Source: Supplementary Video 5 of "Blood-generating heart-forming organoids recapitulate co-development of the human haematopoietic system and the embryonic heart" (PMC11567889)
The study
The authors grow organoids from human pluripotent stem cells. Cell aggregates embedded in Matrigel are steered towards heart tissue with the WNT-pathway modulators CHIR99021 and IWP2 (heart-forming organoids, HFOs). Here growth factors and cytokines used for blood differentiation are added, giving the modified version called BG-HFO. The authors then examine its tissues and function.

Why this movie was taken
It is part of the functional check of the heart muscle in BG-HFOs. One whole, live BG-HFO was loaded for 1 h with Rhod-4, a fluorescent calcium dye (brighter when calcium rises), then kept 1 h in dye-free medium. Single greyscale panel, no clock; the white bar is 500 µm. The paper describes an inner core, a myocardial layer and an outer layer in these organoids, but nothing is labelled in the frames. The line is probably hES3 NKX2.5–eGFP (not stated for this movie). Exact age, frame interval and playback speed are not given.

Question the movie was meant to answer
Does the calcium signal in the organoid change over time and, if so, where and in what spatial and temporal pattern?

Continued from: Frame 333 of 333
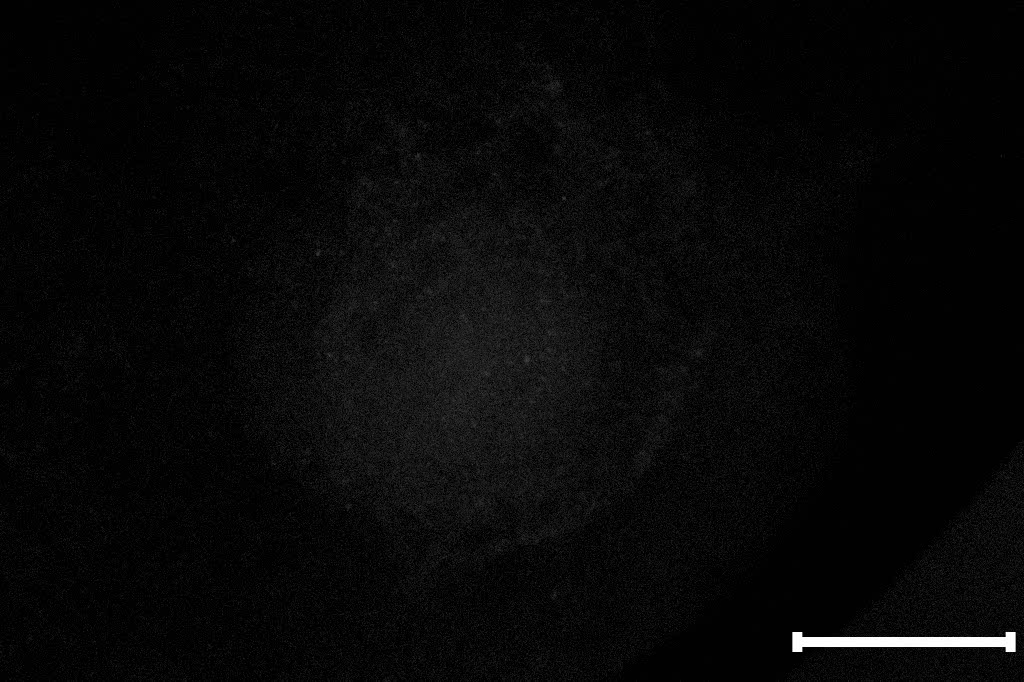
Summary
The heart-like muscle of this living BG-HFO beats spontaneously. Twelve Rhod-4 transients start on the leading side near frames 21, 48, 73, 99, 123, 149, 175, 202, 229, 256, 283 and 309, about 26 frames apart (range about 25–27), with none skipped. In each, cytosolic calcium jumps within two to four frames, falls sharply, then drains slowly; beat-to-beat size varies by only a few per cent. In human stem-cell-derived cardiomyocytes, L-type entry and ryanodine-receptor release cause such a jump and SERCA refills the store (PMC3069979); the sodium–calcium exchanger probably exports the rest. The same side leads in all twelve beats, and excitation runs along both arms of the wall around the core to reach the far side about one frame later. A fixed pacemaker-like region driving gap-junction-coupled muscle is therefore probable, though untested.

Every transient is followed by contraction. The ragged tip is drawn in about 25 µm, the late flank about 15 µm and the far rim about 11 µm, all toward a core that stays in place, and most of the movement is undone within about eight frames. Calcium release is thus followed by mechanical work. The core's glow shows only a 5–6% ripple, probably stray light from the muscle.

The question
Yes, the calcium signal changes over time, and the movie answers this clearly. It is rhythmic: twelve similar transients with quiet phases between (frames 92, 193 and 333 are near the low). It is regional: signal more than doubles in the ragged end and much of the late wall and rim, rises by about a third to two-fifths along the leading side, and barely changes in the core or faint outer tissue. It is coordinated but not perfectly simultaneous: a brief wave leaves the early side (caught at frames 202, 229, 283 and 309) and recruits the far side within about one frame, so nearly the whole wall is active together. The spread takes about a twentieth of the cycle, which argues against an impulse circling the wall. Parent HFOs can show either circular beating or propagation from a distinct initiation point (PMC8192303); this one resembles the second. The answer is partial for the exact origin, beat rate and speed, because no frame interval is given and cells may lie out of focus. Cell identity is unlabelled.

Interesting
First, calcium rises before anything moves: at frames 202, 229 and 283 the leading wall has made half to two-thirds of its rise while the ragged tip is still at rest. This suggests working excitation–contraction coupling. I am sure of the order, but not that each moving stretch generates its own force, since neighbours could pull it. Blebbistatin should stop the motion and spare the transients; it would also show how far movement distorts the Rhod-4 signal.

Second, the leading side has the smallest fractional calcium rise in the wall and itself hardly moves. It may contain specialised pacemaker-like cells, or simply a thin strip less electrically loaded by neighbours; out-of-focus glow could also dilute its signal. A stable leading side is well supported; its cause is unknown. Fast voltage imaging, local ablation and staining for HCN4 or SHOX2 would help, with carbenoxolone to test coupling.

Third, the interval wanders: about 26 frames at first, shortest near 25 around frames 99–123, about 27 from frames 175 to 283, then 26 again. This is not a steady slowing, so normal variability is a simpler reading than cooling or light exposure, but twelve beats are too few to tell. Longer, timed recordings at controlled temperature and several light doses would test it.

